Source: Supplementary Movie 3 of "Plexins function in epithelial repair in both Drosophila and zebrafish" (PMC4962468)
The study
The authors ask whether Plexin A (PlexA), a semaphorin receptor best known from axon guidance, has any role when damaged epithelia are repaired. They wound fly wing discs, the fly pupal notum and zebrafish tail fins, with PlexA or its relatives reduced.

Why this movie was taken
The pupal notum can be imaged live, so wounds can be followed directly. Left panel: Control. Right panel: PlexA RNAi, expressed in the notum with pnr-Gal4. Pupae were staged at 13 h after puparium formation and filmed at 29 °C on a spinning disk microscope (60x oil objective). Wounds were made with a pulsed ultraviolet laser. The grey signal outlines cells and is most likely E-Cadherin-GFP (adherens junctions); the flies also carry mCherry-Moesin, and the caption does not name the channel. Images were taken before wounding and then every 2.5 min for 6 h, according to the methods; the printed clock (h:min) runs from 00:00 to 05:30. No scale bar is visible.

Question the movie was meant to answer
How does the epithelium behave over time after a laser wound, and does it differ between control and PlexA RNAi?

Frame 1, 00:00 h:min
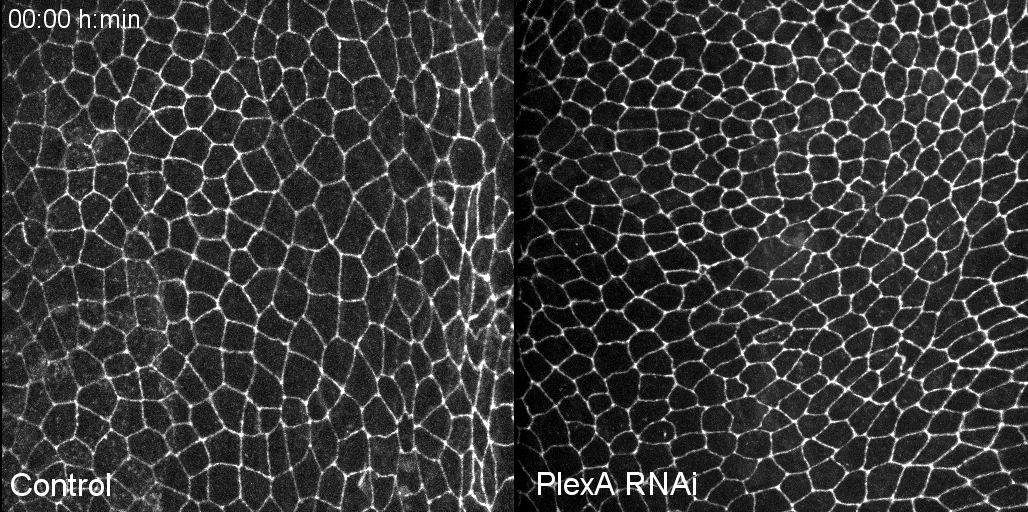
The pupal notum is a single-layered epithelium that will form the back of the fly's thorax. Its cells are joined near their apical surfaces by belts of adherens junctions, where E-Cadherin couples neighbours and anchors contractile actomyosin, so the sheet bears tension yet can still rearrange. After laser ablation in such epithelia, tension typically pulls the gap open. Bordering cells then assemble an actomyosin cable and protrusions, remodel their junctions and close it. PlexA is a transmembrane semaphorin receptor; plexins in other settings restrain Ras/Rap GTPases and reorganise actin and adhesion, so losing it could plausibly impair this response.

Both sheets are still intact: the junctional signal, probably E-Cadherin-GFP, forms an unbroken polygonal network with no gap, so this looks like the state before wounding. PlexA-depleted cells therefore still build continuous junctions. Some of their contacts are wavy, suggesting low local tension, and one tiny apical profile sits among larger neighbours, perhaps a cell leaving the layer, though one frame cannot show that. Control cells look larger on average, and those along one edge are narrow and aligned. These differences may reflect notum region or stage, so they cannot yet be assigned to PlexA loss.

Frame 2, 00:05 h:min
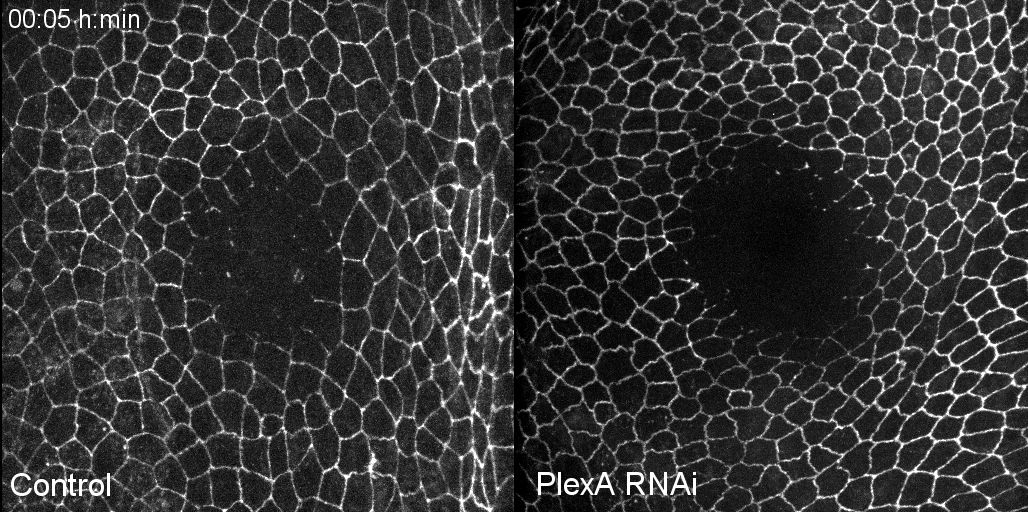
The laser has destroyed a patch of epithelium in both pupae, breaking the continuous junctional belt. Roughly 15–20 cell outlines are lost in the control and about 40 in the PlexA-depleted sheet, leaving isolated specks and short junction stubs that point into the gap where bordering cells have lost their neighbours. Dim but intact outlines at the margin suggest that some surviving cells were partly bleached or shifted out of focus, so the dark area may overstate the cells actually killed.

Neither margin yet carries a smooth, continuous junctional line, so the cells have not visibly organised a contractile edge. Around the PlexA-depleted wound, many junctions have become more jagged than before, probably because they slackened when tension was released or the cells were pushed outward. In other notum wounds, a calcium wave spreads through neighbours within minutes and triggers actomyosin contraction, but that is not visible here. The PlexA RNAi gap is about a fifth wider and, because its cells are smaller, removes roughly twice as many of them. This may reflect only the ablation and notum region, so closure should be judged against each wound's own starting size.

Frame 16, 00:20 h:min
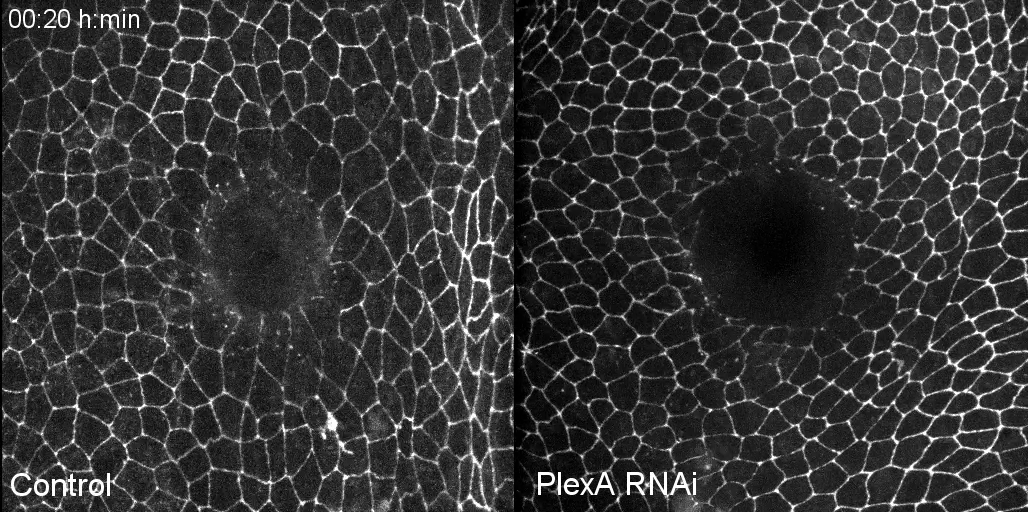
Both epithelia are now contracting around their wounds: over 15 minutes the ragged gaps become smaller and rounder, as expected if tension is building around the margin. Neither edge has a continuous bright junctional line, and this probable E-Cadherin signal would not show an actomyosin cable directly. Some of the apparent shrinkage may be dim margin cells becoming visible again.

On one side of the control wound, bordering cells stretch toward the gap. Their radial junctions lengthen while the cross-junctions between successive cells fade into scattered puncta. E-Cadherin may be being internalised as contacts remodel, or cells may be fusing; in other notum wounds, border loss of this kind can begin within 10 minutes and marks cell fusion (PMC13597085). Haze along the control rim could be leading-edge membrane or out-of-focus material. A few rows out, a bright, tailed body moves about one and a half cell diameters toward the control wound, crossing cell outlines that hardly move, so it is probably a motile cell or fragment rather than part of the sheet.

PlexA-depleted cells form puncta at their margin too, and their jagged junctions straighten, supporting the idea that the slack was temporary. This gap has shrunk proportionally less so far, but one wound per genotype cannot establish a defect.

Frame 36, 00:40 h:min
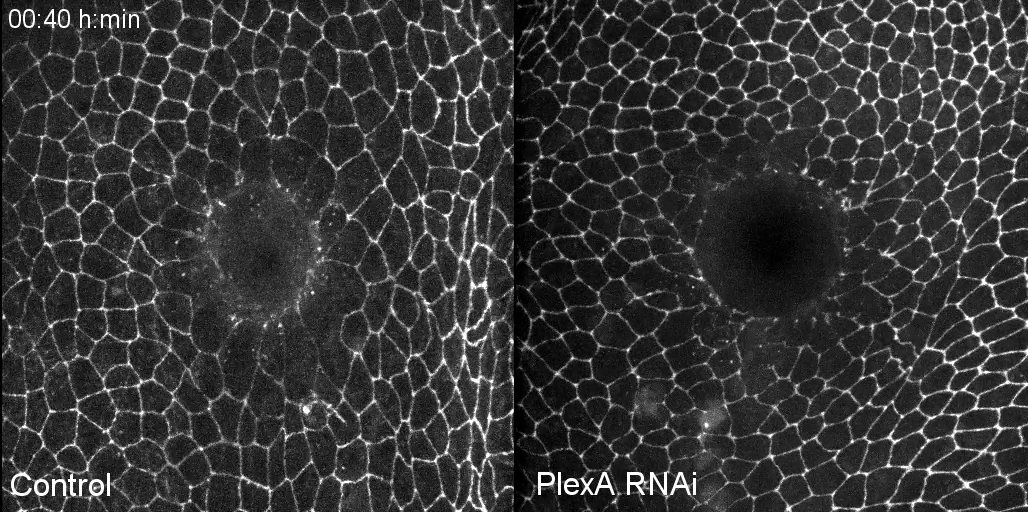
The wound margins keep contracting, now more slowly than in the first minutes. The control gap draws in mainly from its flanks and is oval, so pulling or resistance is probably uneven around it. The PlexA-depleted gap shrinks from all sides and stays nearly circular. Over this interval it loses about as much of its area as the control, roughly a fifth. The surrounding sheet behaves differently, however: a ring of cells about two rows outside the wound contracts by about 4% in area in the control but under 2% around the PlexA-depleted wound. The PlexA-depleted edge is therefore probably advancing by spreading of its bordering cells, with little inward movement of the tissue behind them.

Control bordering cells are losing resolvable junctions: the radial contacts that were stretched at 00:20 fade, leaving a broad zone without clear outlines beside the gap. Intact cells next to this zone develop rounded faces, as if the missing contacts no longer pull on them. E-Cadherin removal or cell fusion could explain this, although tilting of the junctions out of focus could too. Meanwhile, bright puncta and short radial streaks gather at the control rim, probably adhesion sites clustering where bordering cells meet. The PlexA-depleted rim gathers similar puncta, so this remodelling begins despite the knockdown.

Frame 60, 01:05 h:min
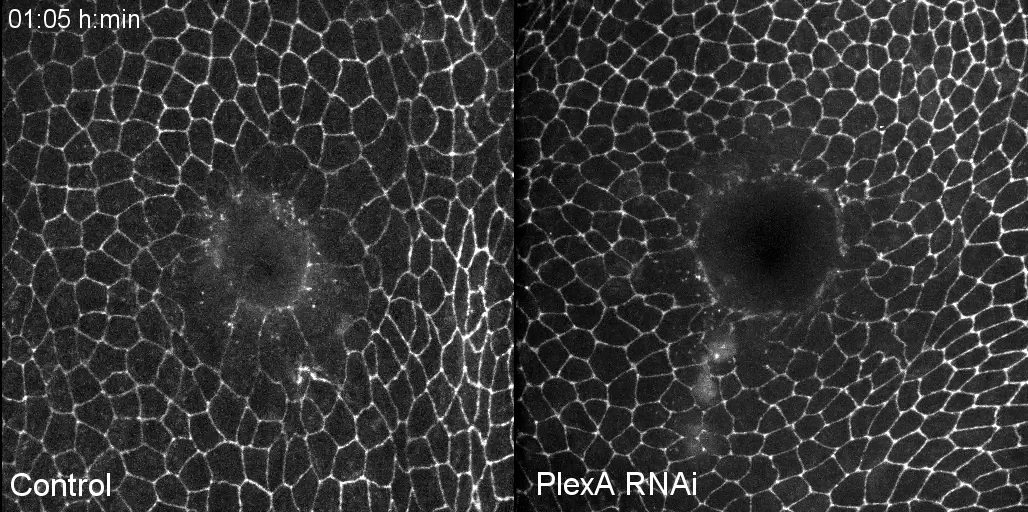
Closure is still proceeding but more slowly, and the two wounds now diverge. The control gap loses roughly a quarter of its area in 25 minutes, while the PlexA-depleted gap loses only about a tenth and keeps a nearly fixed width. The tissue behind agrees: the ring of cells about two rows out contracts by 7–8% in the control but only about 2% around the PlexA-depleted wound. This strengthens the possibility of slower closure without PlexA, though it is one wound each and some control movement could be developmental flow of the notum.

The PlexA-depleted margin nevertheless remodels: puncta collect along it and part of the rim straightens into a thin junctional line. Adhesion clustering therefore seems less affected than inward movement, perhaps because force is weaker or surrounding cells yield less.

Control cells beside the gap still lack most outlines, with only a few faint radial contacts, so junction loss has persisted. The bright, tailed body keeps approaching the control wound; since 00:05 it has covered about three cell diameters and halved its distance to the wound centre. It brightens again until about 00:55, then dims. Hazy bodies near the PlexA-depleted wound also shift within minutes toward the gap. Both may be haemocytes, which gather at the basal side of other notum wounds (PMC13597085), but no marker identifies them.

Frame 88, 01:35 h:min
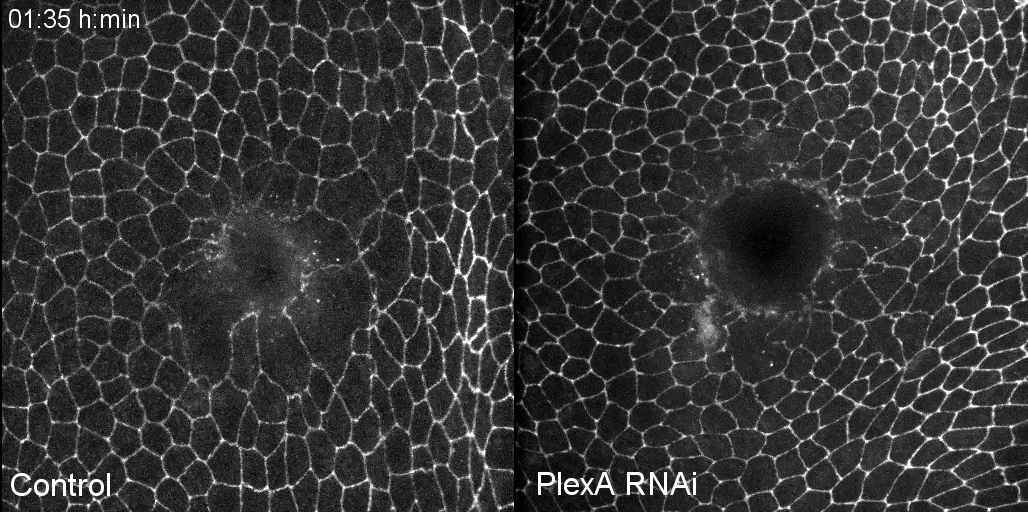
Both wounds keep closing, and the control remains ahead: its gap loses roughly two fifths of its area in 30 minutes and narrows into an oval, while the PlexA-depleted gap loses about a seventh. The surrounding cells also draw in about twice as fast in the control. This strengthens the case for slower closure without PlexA, though only for this pair of wounds, and the hazy control rim makes its area approximate.

Some control junctions become clear again as long radial contacts between cells stretched toward the gap. Fusion therefore cannot explain all the earlier fading; temporary E-Cadherin removal or tilting out of focus fits better there. Flanking these cells, broad territories still lack internal outlines, so fusion remains possible. The bright, tailed body near the control wound fades from view by about 01:20, as if it had left the focal plane or broken up.

The PlexA-depleted margin retains clustered puncta, probably adhesion remnants or remodelling sites. Hazy bodies beside it change shape, and one ends against the rim, making motile haemocytes more likely than inert debris, though no marker confirms this.

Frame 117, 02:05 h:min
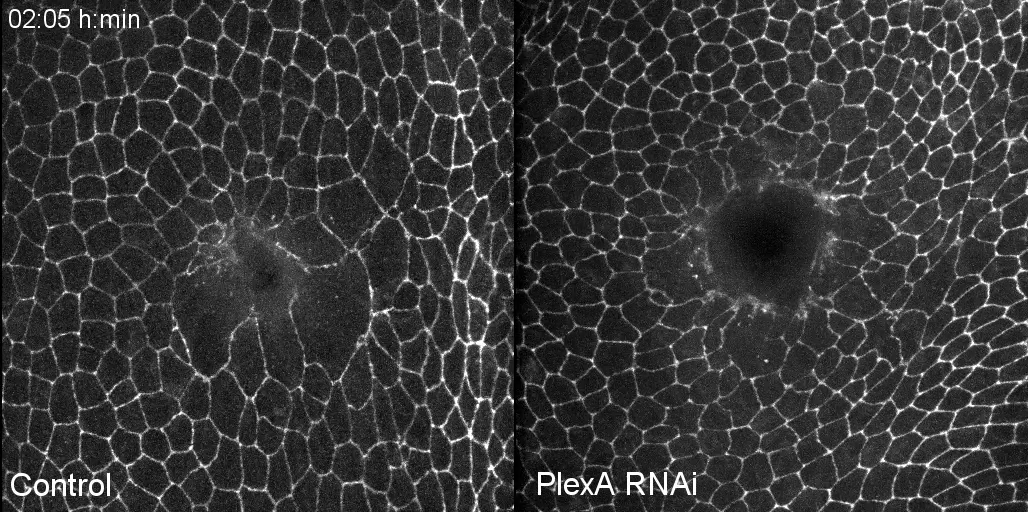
The control epithelium is nearing closure, while the PlexA-depleted wound remains wide open. The control gap loses about half its area and shrinks to a small dark remnant within hazy, dim tissue, and the scattered puncta beside it give way to streaks and an almost continuous junction running to a neighbouring cell. Bordering cells are probably re-establishing E-Cadherin contacts as they meet. The territories flanking the radial cells now have sharp, rounded outer borders but still no visible internal junctions, and a cell on the border of one of them shrinks to a tiny apical profile. Both changes strengthen the case for fusion: in other notum wounds, border loss is followed by rounding of the fused cell, and shrinking cells join neighbouring syncytia (PMC13597085). No cytoplasmic marker confirms it here.

The PlexA-depleted gap loses little more than a tenth of its area and turns angular. Its rim puncta extend into short radial streaks, so bordering cells probably pull unevenly without advancing far. The hazy body rounds up, leaves the rim and disappears from view by 01:50, as a motile haemocyte might. Since 00:05 the ring of cells about two rows out has contracted by only about a tenth in area, against about a quarter in the control.

Among the crowded, narrow control cells far from the wound, one tiny apical profile collapses into a bright junction, probably a delamination like those known to relieve crowding in the notum.

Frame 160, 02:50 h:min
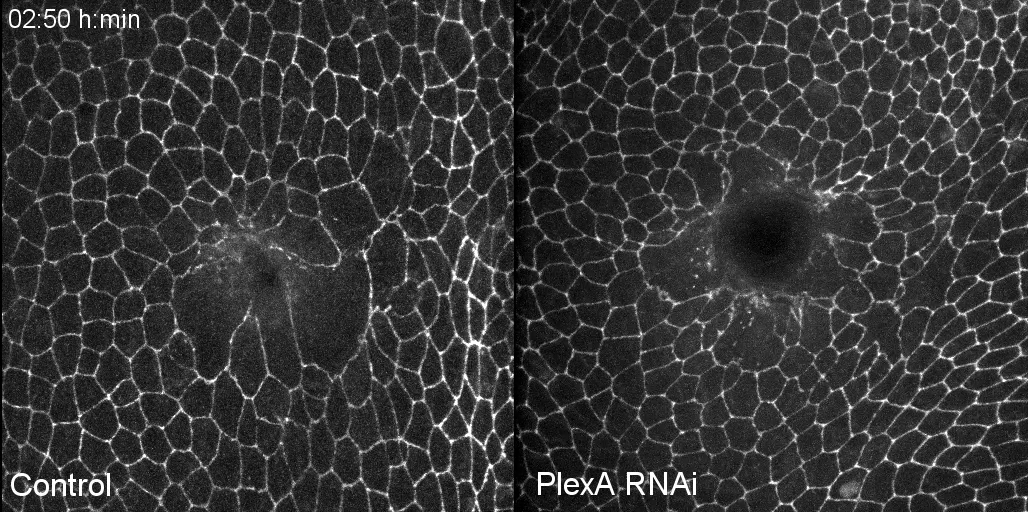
The PlexA-depleted epithelium now draws in faster than before: the surrounding ring of cells contracts at one and a half to two times its rate over the previous half hour. The dark gap itself loses only about a sixth of its area in 45 minutes and changes from angular back to nearly round. Force around the margin has probably become more even, and closure is delayed in this wound rather than blocked.

Its bordering cells also reorganise much as control cells did earlier. Broad, rounded territories without internal junctions develop on opposite flanks, through either cell enlargement or fusion. Narrow neighbours stretch toward a bright junctional cluster at the rim, suggesting that they are pulled there. Along other parts of the margin, puncta and radial streaks now lie behind the gap's edge, as if cell fronts have moved past old adhesion sites, though the fuzzy edge makes this tentative.

The control panel shows new images only until 02:15 and is then held on that last one, so nothing can be said about control closure afterwards. In those last ten minutes its small remnant shrinks slightly while the long radial contacts persist. A cell a few rows out rounds up and its junctional outline thins, probably on entering mitosis, since rounding Drosophila epithelial cells can lower E-Cadherin (PMC7132200).

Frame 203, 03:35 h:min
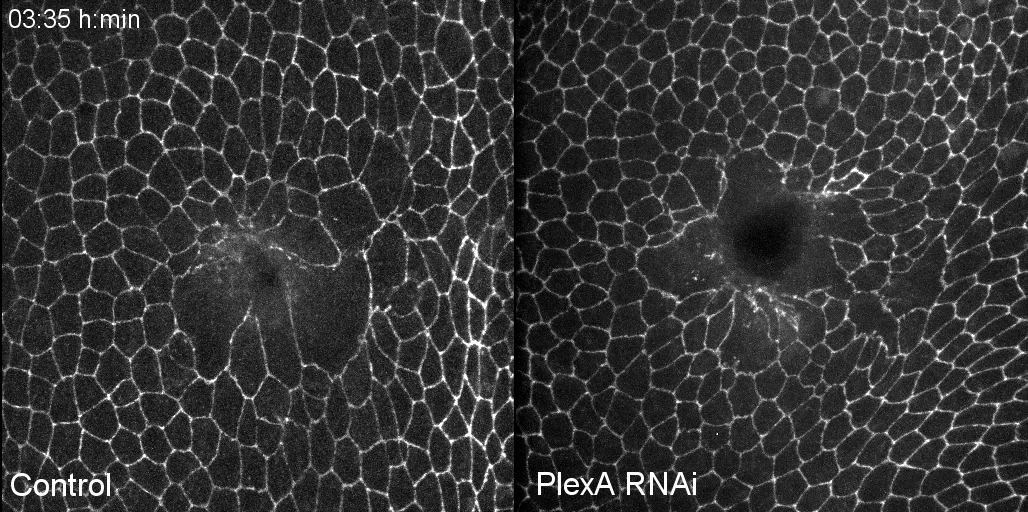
The PlexA-depleted epithelium keeps closing at a steady pace: its gap loses roughly a fifth of its area in 45 minutes and stays nearly round, and the surrounding cells continue to draw in at least as fast as before. On one flank, scattered rim puncta give way to long, branching junctional streaks, and narrow radial cells behind them regain clear outlines. These cells are probably stretching inward while rebuilding E-Cadherin contacts, as control cells did from about 01:35.

Two or three cells back from the wound, junctions break into ragged stubs and disappear, merging several profiles into a broad territory that persists. Cell fusion fits: in other notum wounds, syncytia form around the damage and help close it, although there most border loss comes within the first hour (PMC13597085), so fusion here would be late. Selective E-Cadherin loss could look the same without a cytoplasmic marker.

The control panel still holds its 02:15 image, so final control sealing cannot be judged.

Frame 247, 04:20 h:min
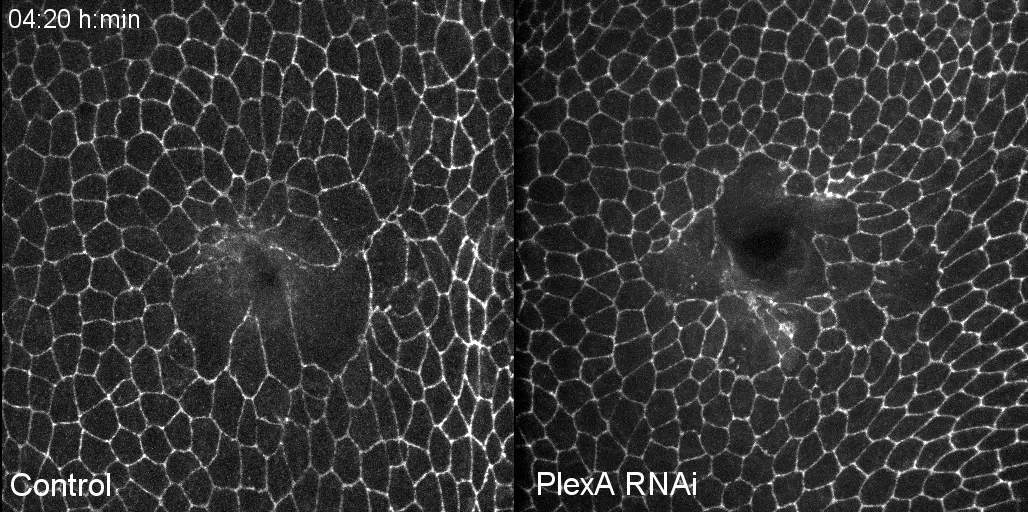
The PlexA-depleted epithelium keeps closing: its dark gap loses nearly a third of its area, though the edge is fuzzy, and changes from round to flattened and irregular, while the surrounding cells draw in at an unchanged pace. From about 04:00, a faint curved band lies inside the rim on one flank, perhaps a thin cell front advancing over the gap or tissue below the focal plane.

The narrow radial cells do not keep the clear outlines I took for rebuilding at 03:35. Their branching junctions shorten and bunch into a compact bright cluster, so these cells are more likely constricting or losing apical area as E-Cadherin contacts are gathered together. They need not be leaving the layer: around other notum wounds, all the shrinking cells whose nuclei were followed joined neighbouring syncytia instead of extruding (PMC13597085). Neither fate is resolved here.

Farther back, ragged stubs give way to a smooth, rounded border around a broad territory, and another beside the gap gains a sharper outer edge. Surviving contacts are probably regaining tension around enlarged or fused cells. The control image is still held, so the genotypes cannot be compared here.

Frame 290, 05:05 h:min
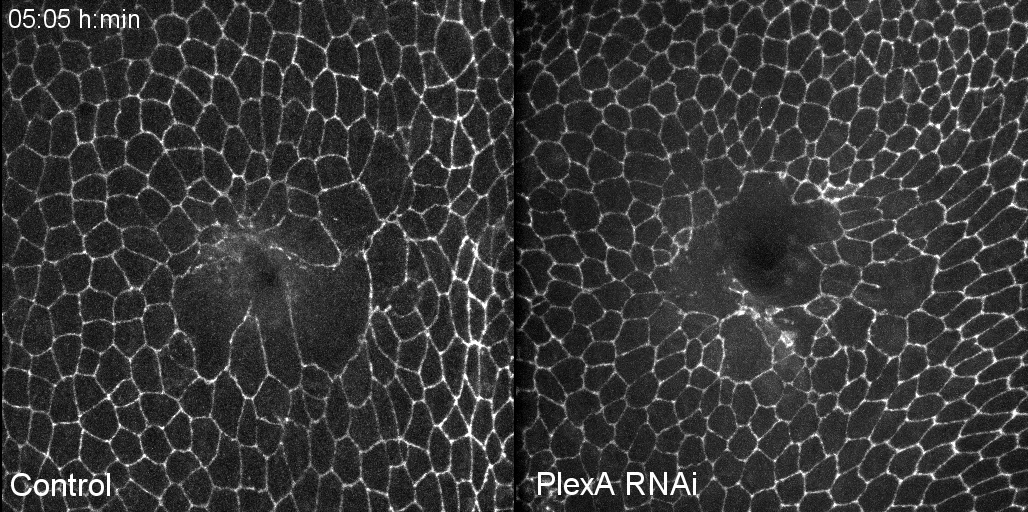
The PlexA-depleted epithelium is still repairing at much the same pace: the surrounding ring of cells contracts by about 7% in area, as in the previous interval. Its dark core looks smaller and fainter than at 04:20, with dim, continuous tissue without junctions around it, but that change comes in a single step between 04:35 and 04:40, when the core also shifts sideways, and its size then stays level. A change of focal plane explains this better than sudden closure, so the core cannot be compared across that step. The curved band I suggested might be a cell front fades at about the same time, leaving that idea unsupported.

The junctions recover unevenly. A broad territory beneath the rim gains a smoother, rounded border, suggesting renewed tension. Farther back, another keeps a junction stub that ends freely inside it. Intact neighbours should share an unbroken belt, so this fits incomplete fusion or local E-Cadherin loss. The compact bright cluster persists, so the gathered contacts have not been cleared. The control panel remains held.

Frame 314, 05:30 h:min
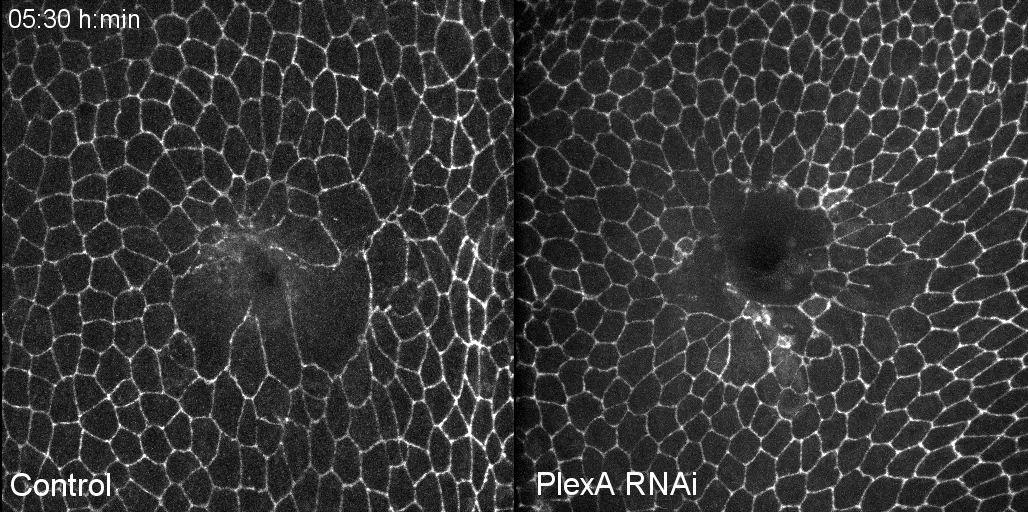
The PlexA-depleted epithelium ends the recording still open: over these 25 minutes its dark core does not measurably shrink, although the cells around it keep moving in. The ring about two rows out contracts by 8% in area, faster than before, and has now lost over a third since wounding. On one flank the smooth rim gives way to puncta and short radial streaks slightly further in, and the neighbours behind it stretch toward the gap, so this side is still being drawn inward. On the opposite flank, the broad territory I described as rounding up narrows, its straight sides converging on the bright junctional cluster. That cluster probably transmits or anchors tension, rather than being just a remnant of collapsing cells.

The free-ending junction stub persists inside its territory, making it a stable defect in the belt and leaving fusion and local E-Cadherin loss both possible.

The control image is still the one from 02:15, but that wound was nearly closed by 02:05, whereas this one is not at 05:30. This pair therefore suggests that PlexA speeds closure, while junction remodelling can proceed despite its knockdown; replicate wounds of matched size are needed to establish this.

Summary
The notum is a single-layered epithelium whose adherens junctions, probably marked here by E-Cadherin-GFP, hold cells together and transmit tension. Both sheets form continuous networks at 00:00, and by 00:05 the laser has destroyed a patch in each, roughly 15–20 cells in the control and about 40 smaller cells in the PlexA RNAi sheet. Surviving cells draw the ragged margins into rounder gaps by 00:20–00:40, probably through actomyosin contraction, which this signal does not show directly. They also remodel adhesion: margin junctions fade or break into puncta, and some control cells regain long radial contacts by about 01:35.

The control gap is reduced to a small remnant by 02:05, and its panel is held on one image from 02:15, so its final sealing is not seen. The PlexA-depleted gap is still wide at 02:05, its surrounding tissue draws in faster from then on, and a dark core remains at 05:30. In both genotypes, broad territories without internal junctions appear beside the wound, consistent with fused or enlarged cells.

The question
The movie answers this partly. Both epithelia round up, contract and remodel their junctions, but the PlexA-depleted one closes more slowly. The gaps lose similar shares of area from 00:20 to 00:40, yet the tissue behind the PlexA-depleted edge already moves in less. By 02:05 a ring of cells about two rows outside the wound has lost about 27% of its area in the control and 11% with PlexA RNAi; the latter reaches 27% only at about 04:20. It keeps contracting to 05:30, so repair is delayed rather than abolished. The PlexA-depleted wound began about a fifth wider, which could contribute to it staying open, although it also lost a smaller share of its area between 00:40 and 02:05. One wound per genotype, fuzzy margins, possible differences in notum region or developmental flow, and a focus change near 04:40 prevent a firm conclusion or identification of the mechanism. In other notum wounds the pnr-Gal4 driver alone slightly slows the wound edge (PMC13597085), and whether this control carries it is not stated.

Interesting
First, wound-edge cells may fuse: broad territories lack internal junctions in the control at 02:05 and the PlexA-depleted sheet from 02:50. Fusion is established in other notum wounds, where it is estimated to speed closure by about a third (PMC13597085). I am moderately confident of fusion here and unsure whether PlexA loss delays it. Photoactivated cytoplasmic GFP spreading between former neighbours, with a membrane marker, would test it.

Second, PlexA-depleted cells gather branching junctions (03:35) into compact bright clusters that persist at 05:30. The gathering is clear; whether these are tension anchors, cells fusing by apical shrinking or cells failing to leave is uncertain. Myosin imaging, laser cuts beside the clusters and z-stacks with labelled nuclei would distinguish them.

Third, bodies move toward both wounds: a bright, tailed one approaches the control wound by about three cell diameters between 00:05 and 01:05, and hazy ones near the PlexA-depleted wound (00:40) change shape, one leaving view by 01:50. They may be haemocytes, with low confidence; a haemocyte-specific reporter could identify them, and haemocyte ablation could test whether they affect closure.

